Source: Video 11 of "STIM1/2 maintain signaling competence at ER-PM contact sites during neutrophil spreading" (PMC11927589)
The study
The authors delete Stim1 and Stim2, which sense calcium in the endoplasmic reticulum, in mouse myeloid cells, and examine calcium signals, membrane contact sites, actin and cell shape as neutrophils settle on a solid surface.

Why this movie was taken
It is the Stim1/2-deficient half of a pair; the other movie shows a wild-type cell under the same conditions. The cell is a bone marrow neutrophil from a Cebpa-cre/+; Stim1 fl/fl; Stim2 fl/fl mouse, loaded with SiR-actin, a live probe for filamentous actin, and dropped onto poly-L-lysine-coated glass. Single panel: transmitted light (DIC, grey) overlaid with SiR-actin, described as red fluorescence that brightens as actin assembles into filaments. In the frames the overlay runs from blue-violet to pink; the colour scale is not explained. 63× magnification, one frame every 2 s; printed clock (min:s) from 00:00 to 03:58. Scale bar 5 µm.

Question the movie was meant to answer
Where and when does filamentous actin change in a neutrophil without Stim1/2 on the surface, and how does the cell's shape change?

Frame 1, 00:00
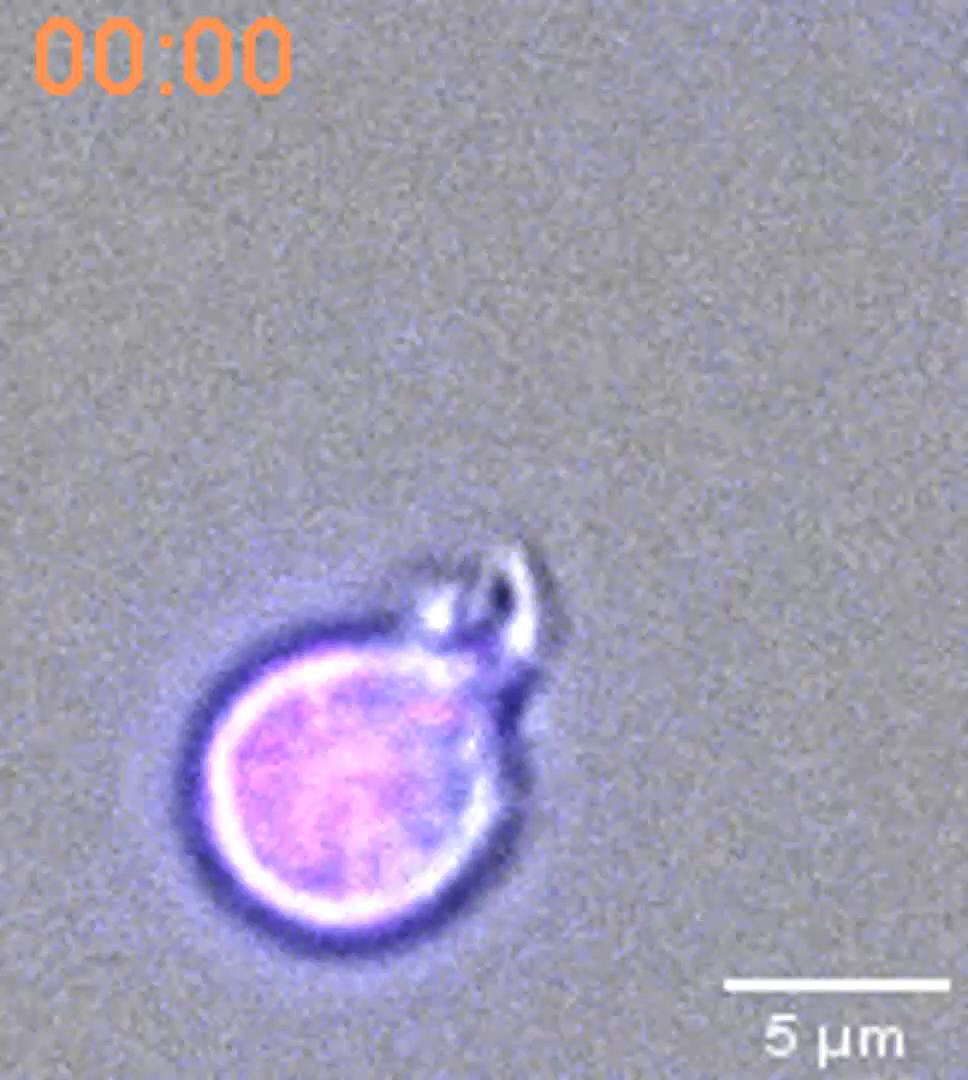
This is a single bone marrow neutrophil whose myeloid lineage has deleted Stim1 and Stim2. Normally, STIM proteins sense falling calcium in the endoplasmic reticulum, move to its contacts with the plasma membrane and open Orai channels, so that calcium enters the cell. Calcium and Rho-family GTPases in turn influence where actin polymerises, pushing out ruffles and lamellipodia, and where myosin contracts the cortex. Poly-L-lysine holds the cell mainly by charge, so contact with the glass can set off spreading without a chemoattractant gradient. The experiment asks whether, without STIM, the cell can still assemble filamentous actin in the right places and change shape.

The neutrophil has barely spread: its body is still nearly round, about 7–8 µm across, and its thick, refractile edge suggests that it stands tall on the glass. It is not fully quiescent, though, because one side already carries a folded protrusion 2–3 µm long. SiR-actin labels much of the body and is weaker on the side near the protrusion, which itself shows little signal. The protrusion could be a thin ruffle with too little actin to register or a bleb whose membrane has lifted off the cortex; one frame cannot decide. The signal over the body probably includes cortex above and below focus, so it need not mean filaments deep inside.

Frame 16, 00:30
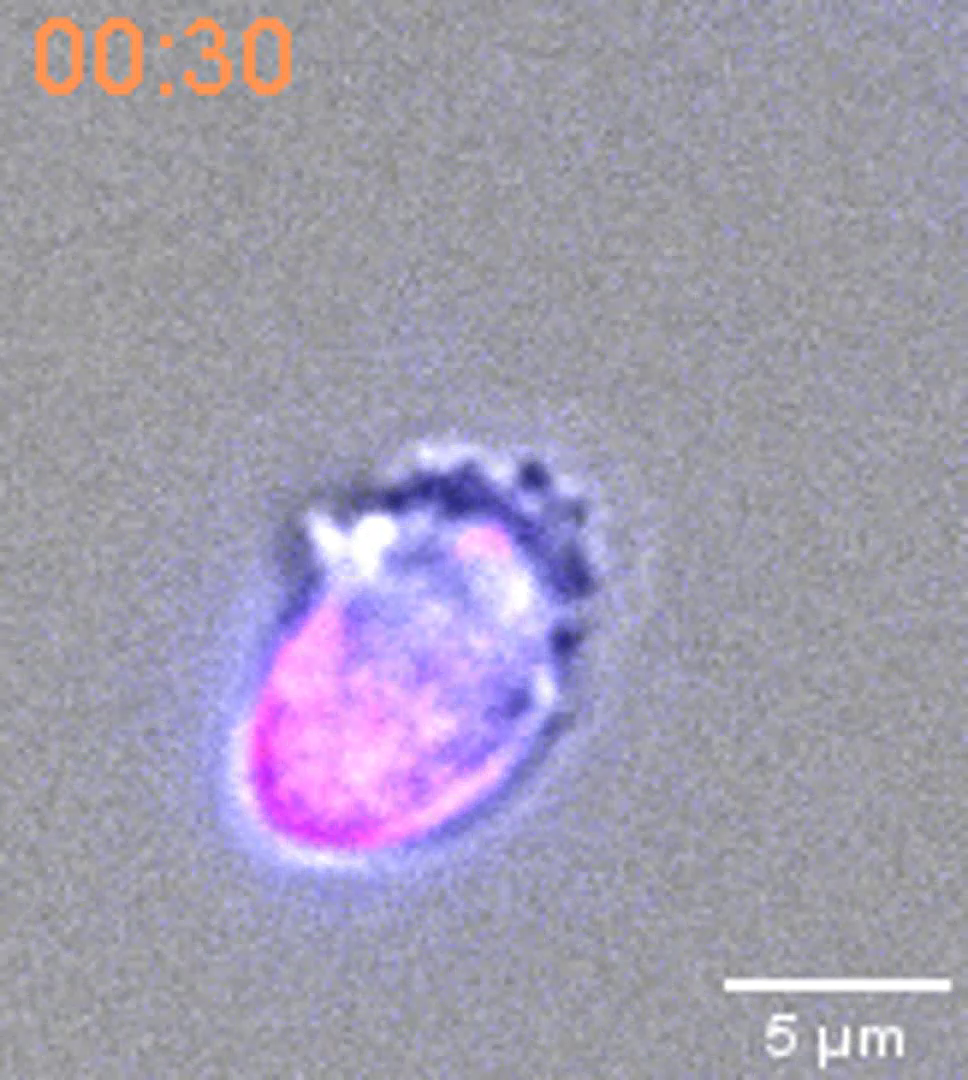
The Stim1/2-deficient neutrophil turns its initial asymmetry into a working axis within half a minute, forming a ruffling front and an actin-rich rear. The protrusion first extends as a branched, ragged tuft until about 00:12–00:18, then shortens by about 1 µm as it folds over by 00:24, and re-extends as a wide, ruffled front by 00:30. This texture favours actin-driven ruffles over the smooth dome of a bleb. The body fills the protrusion, total length stays near 11 µm, and both ends advance nearly 2 µm, so the cell is moving, not just stretching.

From about 00:16, SiR-actin concentrates along the rear cortex, while the front stays dim except for a small focus, present at the protrusion's base from about 00:04 and then just behind the ruffles. In other neutrophils, Rac and Cdc42 drive actin assembly at the front and RhoA controls myosin at the rear (PMC8595366); a similar division is likely here. The front's thin, fast-turning network may label poorly, so dimness does not mean no actin. The thick refractile edge fades as the rear brightens, so flattening or a focus shift may sharpen the signal. In this cell, starting polarity evidently does not require STIM.

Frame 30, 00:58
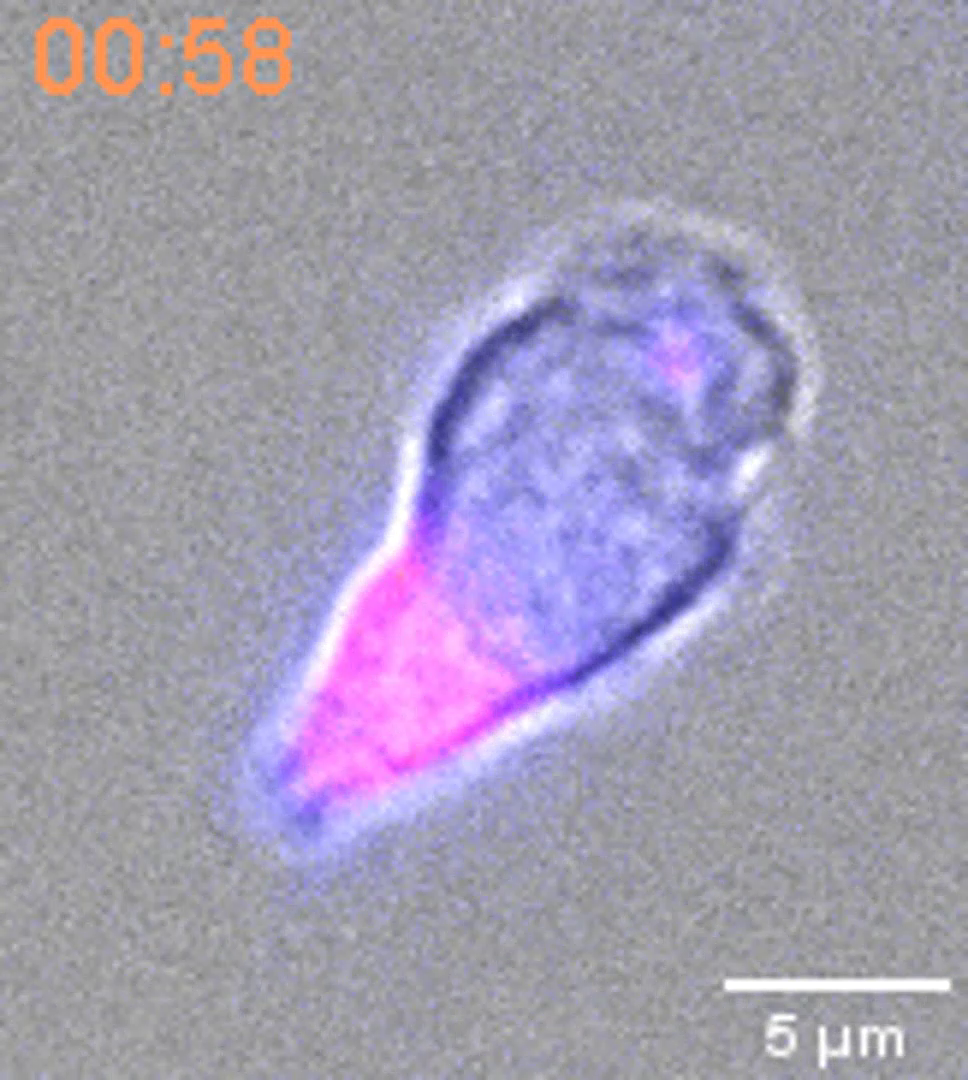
The Stim1/2-deficient neutrophil is now strongly polarised, but its front outruns its tail. The leading edge advances about 6 µm in 28 s while the rear tip moves only about 1 µm, so the cell lengthens from about 11 to 16–17 µm. The earlier advance of both ends has given way to stretching, probably because poly-L-lysine holds the tail.

The actin-rich domain does not shrink or retreat. It keeps an area of about 23 µm² and its forward boundary moves ahead by about 2.6 µm, but the actin-poor front expands much faster, so the domain falls from about a third to under a quarter of the cell. It narrows into a tapering rear cone whose sharpening boundary coincides by 00:54–00:58 with a waist on one flank. The growing cell area therefore comes from the front. Myosin could be squeezing cytoplasm forward, though passive stretching could also narrow the tail. The front's knobbly ruffles smooth into a broader, thinner-looking lamellipodium, still dim in SiR-actin. The small actin focus travels with the front, which argues against an adhesion fixed to the glass; its identity remains unknown. Extending a front and segregating actin rearward thus proceed without STIM in this cell, but detaching the tail has not yet been shown.

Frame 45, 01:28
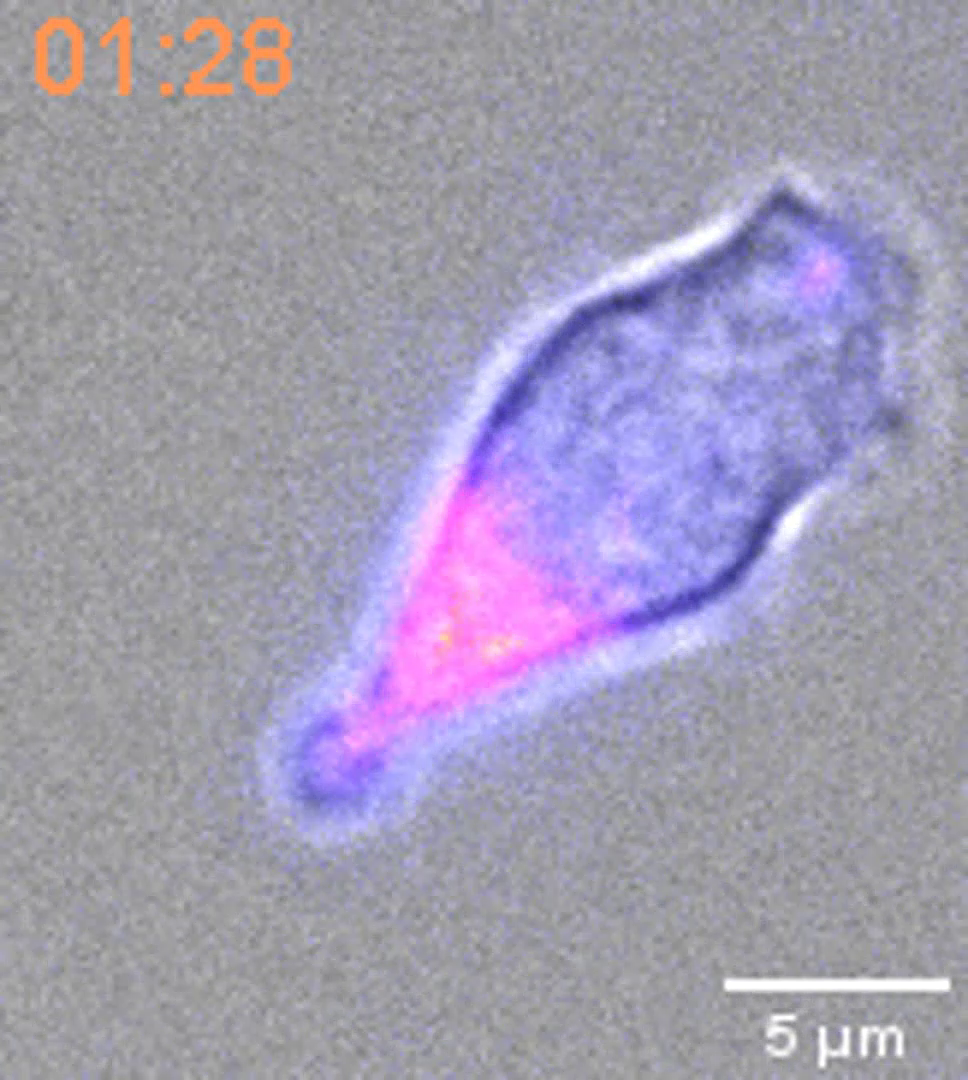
The Stim1/2-deficient neutrophil keeps stretching while its front re-steers and its rear becomes a knobbed tail, or uropod. The front gains about 3 µm and the tail tip less than 1 µm, so length reaches about 19 µm. A second ruffle swells from one flank at 01:04–01:12, then is reabsorbed by about 01:24. Meanwhile, the opposite shoulder sinks back, leaving one lobe that spreads a thin lamella at 01:28. Competing protrusions probably share limited Rac signalling or membrane tension. The small actin focus travels about 4 µm and stays within the winning lobe, consistent with a role in protrusion but not proof of one.

The actin cone moves forward with the body and develops brighter patches from about 01:12, suggesting denser filaments. Behind it, a neck narrows and leaves a dim knob about 2 µm wide. Actomyosin probably squeezes cytoplasm forward while the tip still sticks. The flank waist disappears while the actin boundary persists, so the constriction does not maintain that boundary. Steering works without STIM here; tail release remains incomplete.

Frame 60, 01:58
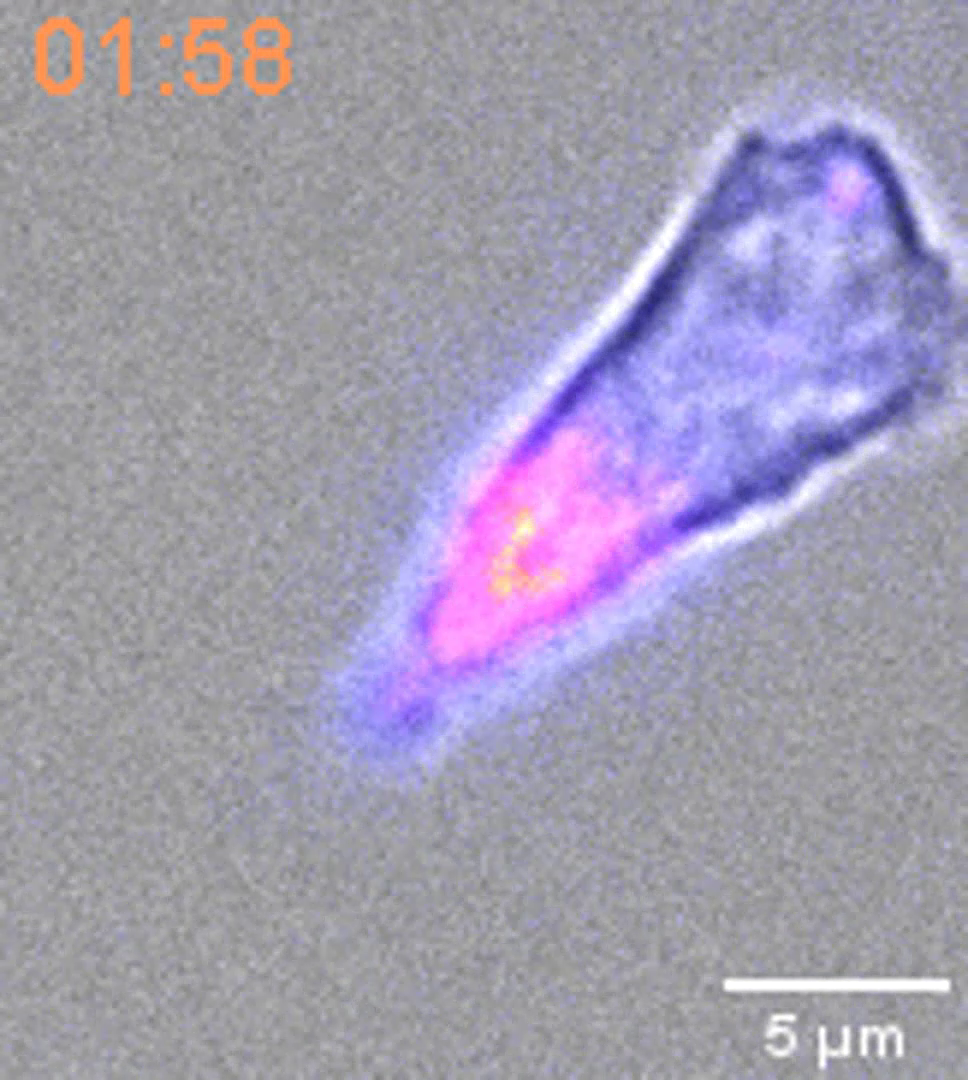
The Stim1/2-deficient neutrophil is now pulling its tail along, so stretching gives way to whole-cell movement. The tail tip advances about 2–3 µm in 30 s, outpacing the visible front, and the cell shortens slightly, from about 19 to 17 µm; one front shoulder reaches the edge of the field, so its full advance cannot be measured. The knob shrinks into the cone as the neck disappears. Its outline also blurs, which could mean that it is lifting off the glass. Rear contraction probably overcomes much of the attachment to poly-L-lysine; pull from the front could contribute. Tail retraction therefore does not require STIM in this cell.

SiR-actin reaches into the neck until about 01:48, then ends more bluntly ahead of the dim tip, while its bright patches grow denser. Such compaction fits a contracting actomyosin network, though myosin is unlabelled. The mid-body slims and the front becomes the widest part, consistent with cytoplasm being squeezed forward. After a smooth-edged phase at 01:38–01:48, the leading edge ruffles again on one side, still accompanied by the small actin focus.

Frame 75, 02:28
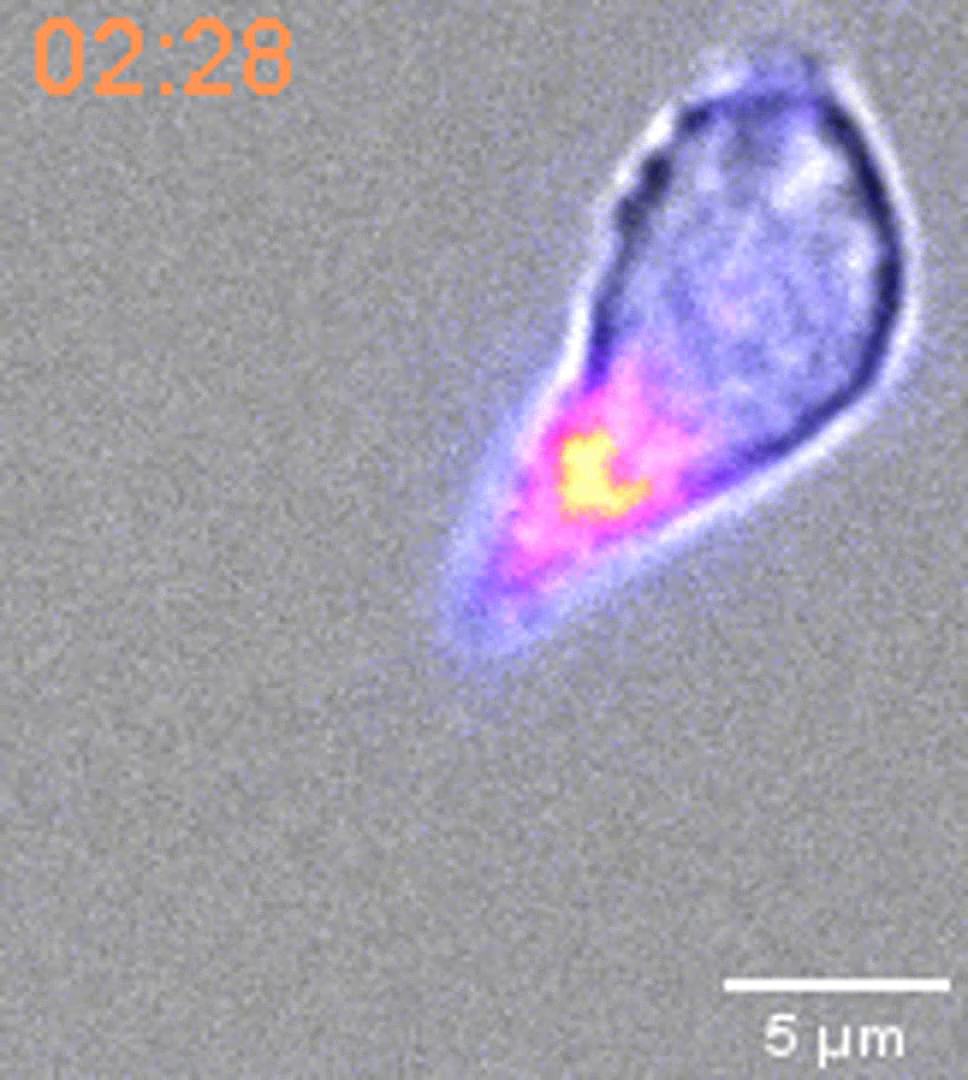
The Stim1/2-deficient neutrophil turns and shortens as its rear catches up with its front. The side of the front that was extended at 01:58 stalls, draws out into a corner by 02:08–02:12 and is withdrawn by 02:18, while ruffles swell on the opposite shoulder. As before, one protrusion wins as another retracts, and the front now swings toward the new side. The tail tip advances about 3 µm but the leading edge gains less than 1 µm along the cell's axis, so the cell shortens by about 3 µm. The displaced cytoplasm probably fills the front, which rounds into a smooth-flanked oval with only a small ruffled cap.

In the rear cone, scattered SiR-actin patches merge by about 02:08 into one dense, persistent mass nearly 2 µm across, which moves forward with the tail. At the same time the whole actin-rich domain shrinks from about 23 to 18 µm². Contraction probably compacts these filaments, though new assembly or a thicker rear could add signal. The small front focus fades by about 02:12 while ruffling continues, weakening the earlier suggestion that it supports protrusion, unless it merely left focus.

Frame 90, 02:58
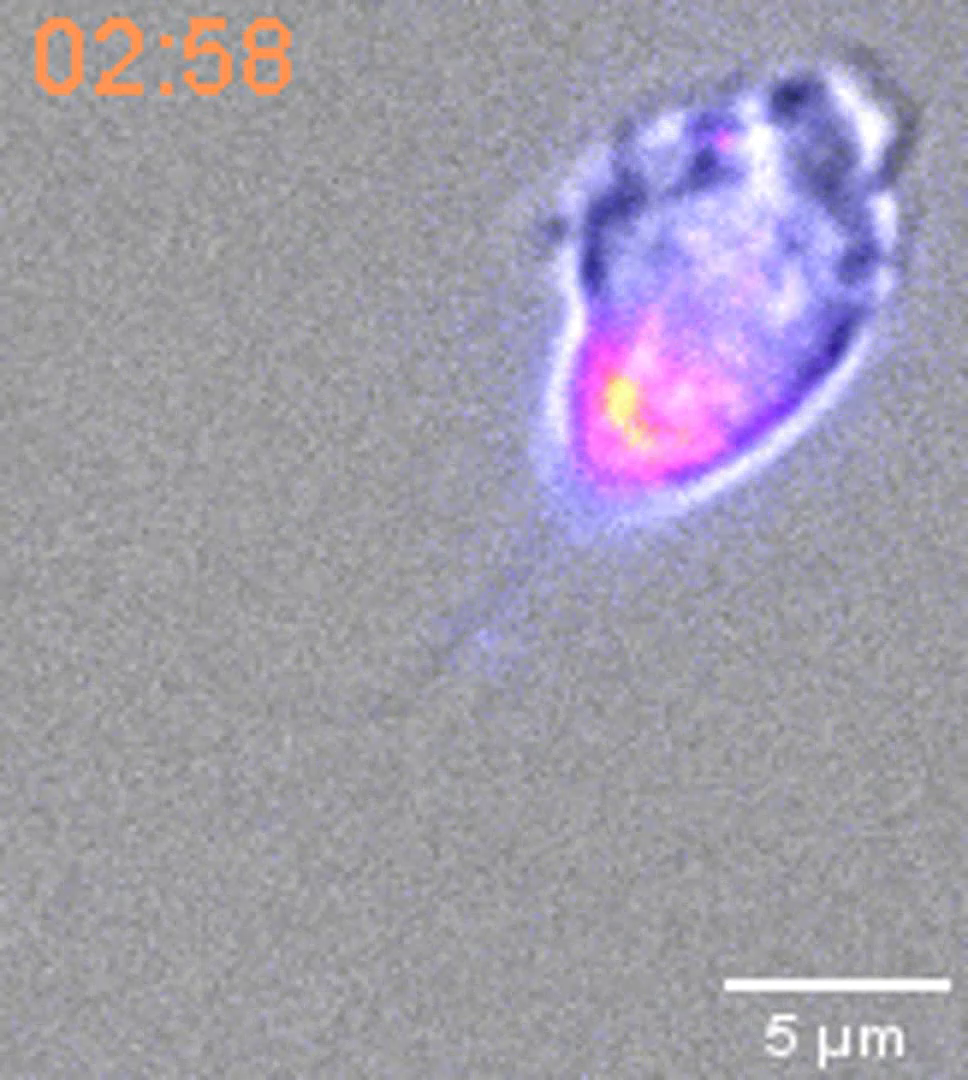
The Stim1/2-deficient neutrophil draws its rear into a compact body while its front ruffles without net advance. The main rear edge moves forward about 4 µm, so the body shortens from roughly 15 to 12 µm, excluding a faint strand that separates from the tail from about 02:34. The strand keeps only weak SiR-actin signal, and its far end stays near the tail tip's 02:28 position, suggesting a retraction fibre still held by the glass. Cell contents withdraw, but part of the membrane probably remains attached.

As the cone rounds into a blunt cup, its dense SiR-actin mass shrinks and dims from about 02:44, to roughly a third of its area. Contractile filaments may be disassembling or spreading as tension falls, although a focus change could contribute. A brief field-wide rise in background at 02:36–02:46 does not explain the loss, because the mass was as large before it.

One front flank pushes out a corner by 02:38; folds then spread across the front, forming a ragged crown by 02:58. Actin growth probably lifts membrane into ruffles rather than extending an attached lamella. From 02:42 a small actin focus appears in this crown, about 2 µm to the side of where the earlier one faded. It is probably a new focus, and it revives a possible link to ruffling.

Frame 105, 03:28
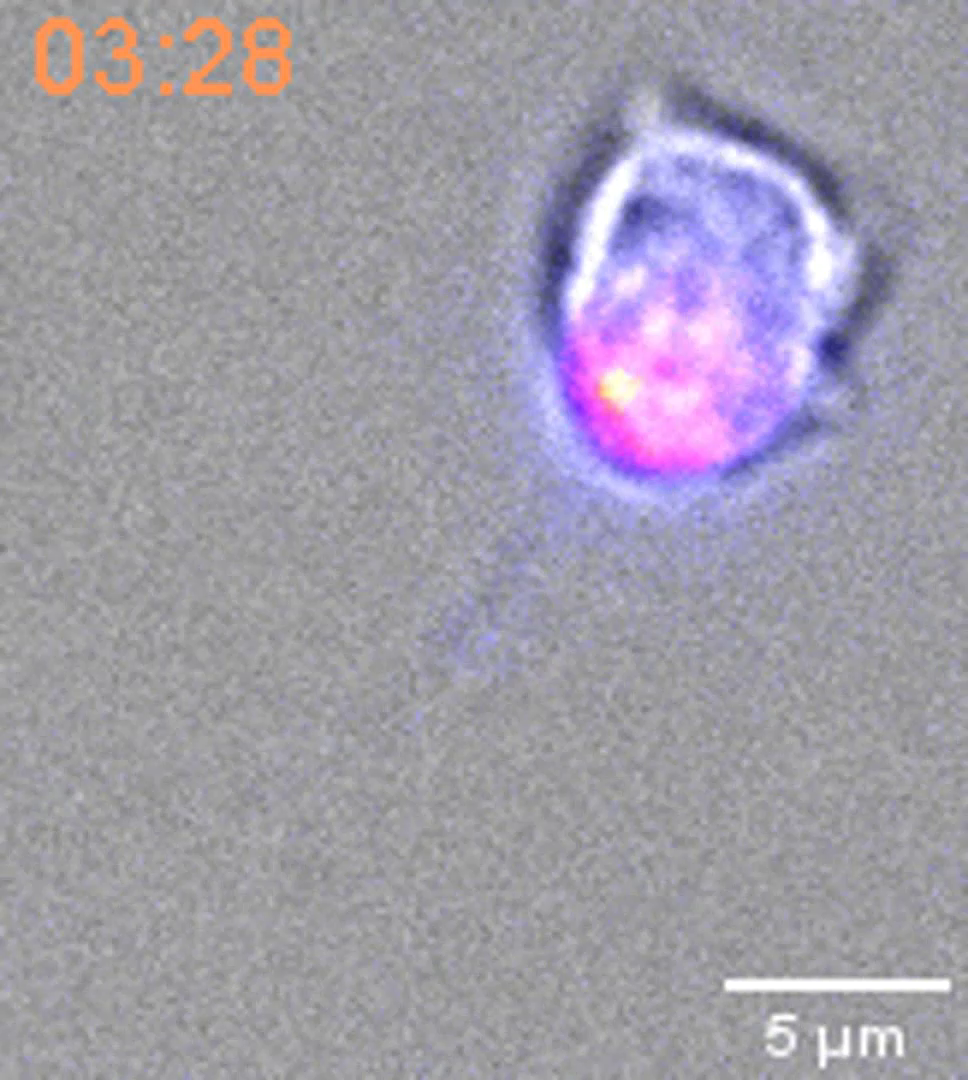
The Stim1/2-deficient neutrophil stops advancing and rounds up as its front collapses. The leading shoulder draws back about 2 µm; the rear creeps forward only about 0.6 µm until 03:10, then halts and begins to slip back. The body shortens from about 12 to 9 µm. Ruffles shrink to a small cap by 03:18, and a smooth, refractile edge surrounds the front by 03:24, suggesting a taller, less attached margin. Rac-driven assembly has probably fallen, letting cortical tension dominate. Small projections on one flank at 03:28 may be new ruffles or blebs.

Actin polarity outlasts the elongated shape: SiR-actin still favours the old rear, although it now reaches further across the mid-body. Its dense patch forms a brief crescent at 03:00–03:10, then shrinks to a spot about 1 µm wide. Contraction or disassembly could do this; rounding may add out-of-focus cortical signal. The front focus disappears by about 03:06 as the ruffled crown recedes, strengthening its link to ruffling. The trailing strand stays in place, consistent with a glass-bound retraction fibre or membrane remnant.

